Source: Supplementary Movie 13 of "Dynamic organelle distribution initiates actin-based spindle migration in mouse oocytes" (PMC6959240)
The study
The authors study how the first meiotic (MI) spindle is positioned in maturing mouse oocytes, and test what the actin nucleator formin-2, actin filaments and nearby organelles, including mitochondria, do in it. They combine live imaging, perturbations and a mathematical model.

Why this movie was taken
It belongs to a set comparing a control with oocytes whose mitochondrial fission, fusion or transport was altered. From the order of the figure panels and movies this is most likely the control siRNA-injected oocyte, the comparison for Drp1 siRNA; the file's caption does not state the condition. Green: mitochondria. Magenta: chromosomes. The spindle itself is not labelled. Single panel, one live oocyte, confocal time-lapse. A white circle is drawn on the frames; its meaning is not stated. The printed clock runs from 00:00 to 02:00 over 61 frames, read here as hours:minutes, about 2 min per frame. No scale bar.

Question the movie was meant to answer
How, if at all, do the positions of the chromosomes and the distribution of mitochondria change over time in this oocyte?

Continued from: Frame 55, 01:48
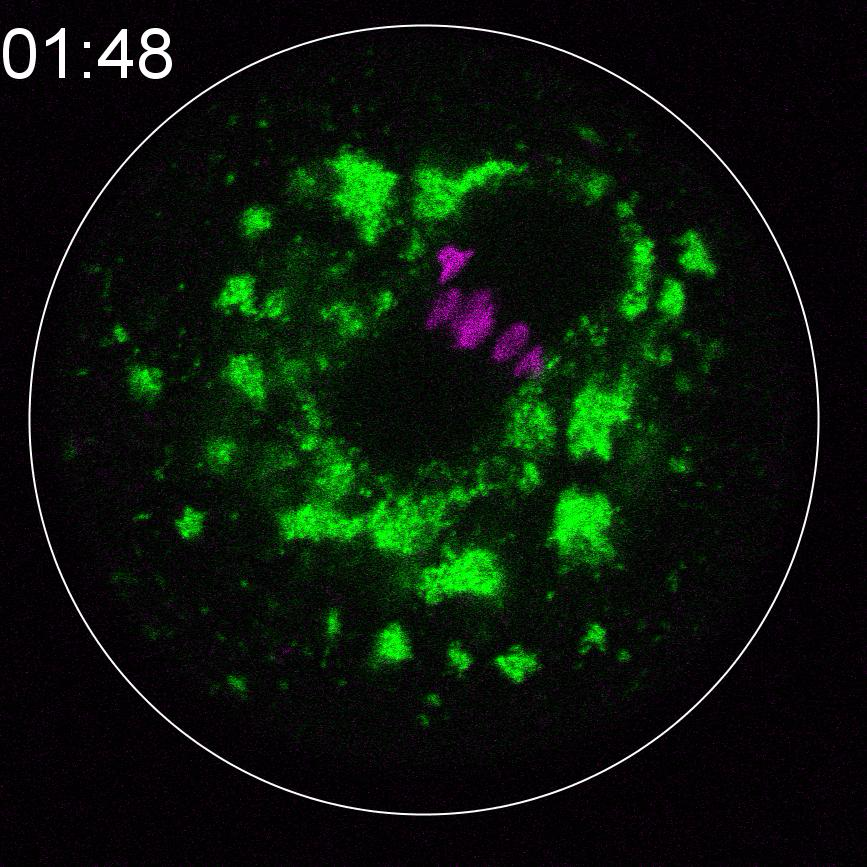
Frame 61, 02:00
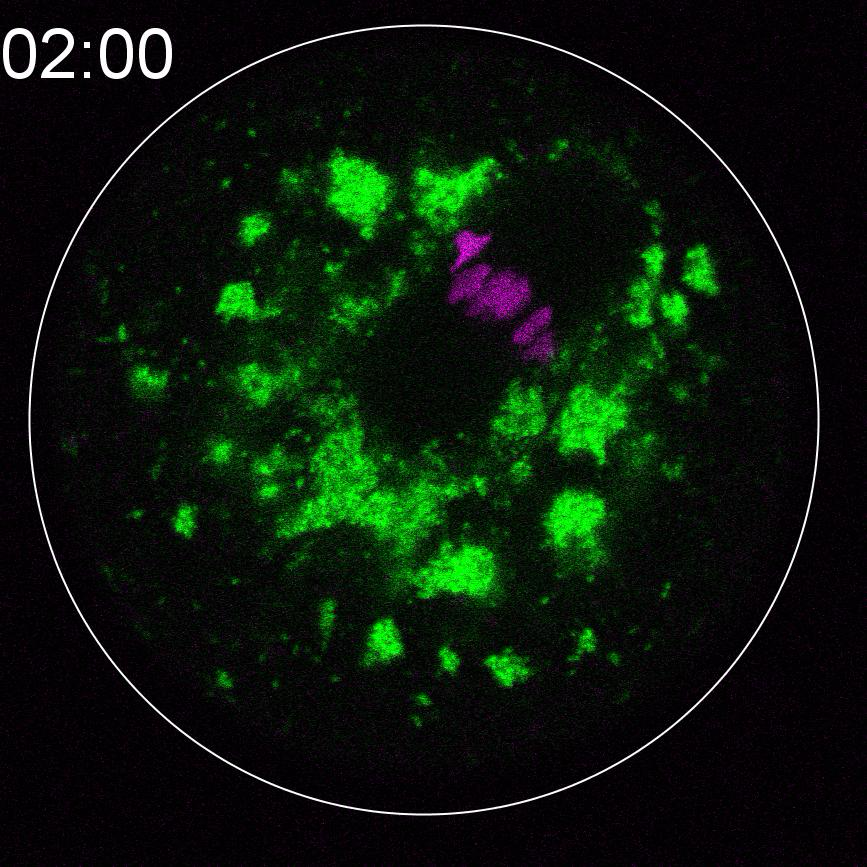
The metaphase spindle takes another step toward the cortex. The chromosome row holds its tilt and advances about 4% of the cell diameter along its presumed axis, mostly between 01:52 and 01:56, then slows. Peripheral mitochondrial clusters shift only about 1%, in mixed directions, so this is spindle movement through the cytoplasm. Such bursts suggest fluctuating net force, probably from formin-2-nucleated actin. The bivalents still form one row, now about 18% of a diameter off-centre, so the movie ends before anaphase and before the spindle completes migration.

At the leading pole the mitochondrial border thins into fragments and sits farther out, as if pushed aside or dispersed. Behind the spindle, separate clumps merge into a broad mass that fills in along the retreating edge of the mitochondria-poor zone. Mitochondria near the spindle thus become front-to-back asymmetric, while distant clusters largely stay put. Whether the trailing mass helps push the spindle or merely follows it remains unresolved.

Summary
The mouse oocyte must carry its MI spindle from the centre to the cortex so that division yields a small polar body and a large egg. From other work, formin-2 and Spire nucleate the cytoplasmic actin network on which this movement depends [PMC3128265]. At 00:00 the chromosomes lay near the centre in a mitochondria-poor zone, the presumed spindle, surrounded by cohesive mitochondrial clusters. By 00:46 about five bivalents were resolved in one row, and they shifted individually along the presumed spindle axis without homologues separating.

Migration began slowly. By 01:24 the row had gained about 3–4% of a cell diameter on the peripheral cytoplasm, while the whole oocyte drifted by about 2% in the frame. It then advanced faster, in uneven steps, to a net gain of about 9% at 01:48 and 13% at 02:00, when it lay about 18% off-centre. The mitochondria-poor zone travelled with the chromosomes and kept nearly the same length, its leading border thinning and mitochondria massing behind it. The movie ends in metaphase, before cortical arrival.

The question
The chromosomes move from near the centre toward one side of the cortex, and mitochondria near the spindle rearrange as they do. Compare 00:00 and 00:32 with 01:24 and 02:00: the leading border opens and moves outward, and a broad mass fills in behind the mitochondria-poor zone, while most distant clusters keep their arrangement. Those clusters and the oocyte edge share a drift of about 2.5–3% over the movie, far less than the chromosomes' advance. In the oocyte as a whole, front and rear mitochondria stay nearly balanced until about 01:24; by 02:00 the front holds about two-thirds as much signal as the rear. Another migrating oocyte of the set (Supplementary Movie 9) shows the same front thinning and rear massing. The descriptive question is answered clearly in this optical plane, except for the end of migration, which is not reached. Whether mitochondria help drive movement is not answered: actin and spindle are unlabelled, and this is one oocyte whose control status is inferred.

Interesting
1. The leading mitochondrial border does not move ahead of the chromosomes: once drift is removed, both borders advance with the row, as if the spindle moves as one body that excludes mitochondria. The arc directly ahead does thin before the fast advance. Its loosening may lower resistance, or an advancing pole may spread it; loss from the focal plane could explain part. I am confident of the shared movement in this plane, not of the cause of thinning. Volumetric imaging with labelled microtubules and actin, plus acute actin depolymerization, would test it.

2. Mitochondria rearrange strongly beside the spindle, while many distant clusters remain recognizable for two hours. Force may therefore pass through the cytoplasm only over short distances, or clusters may be tethered. I am fairly confident of the pattern. Displacement mapping in 3D, with and without disruption of actin or microtubules, could separate these.

3. The bivalent row rocks instead of turning steadily. Its tilt falls by about 20° by 00:32, recovers by 00:46, rises by 20–25° between 01:24 and 01:42 as one end leads, then drops back by about 10°, ending within about 10° of where it began. Uneven forces may steer the spindle, though bivalents moving individually or changing focus could mimic turning. I am moderately sure. Tracking labelled poles in 3D would decide.

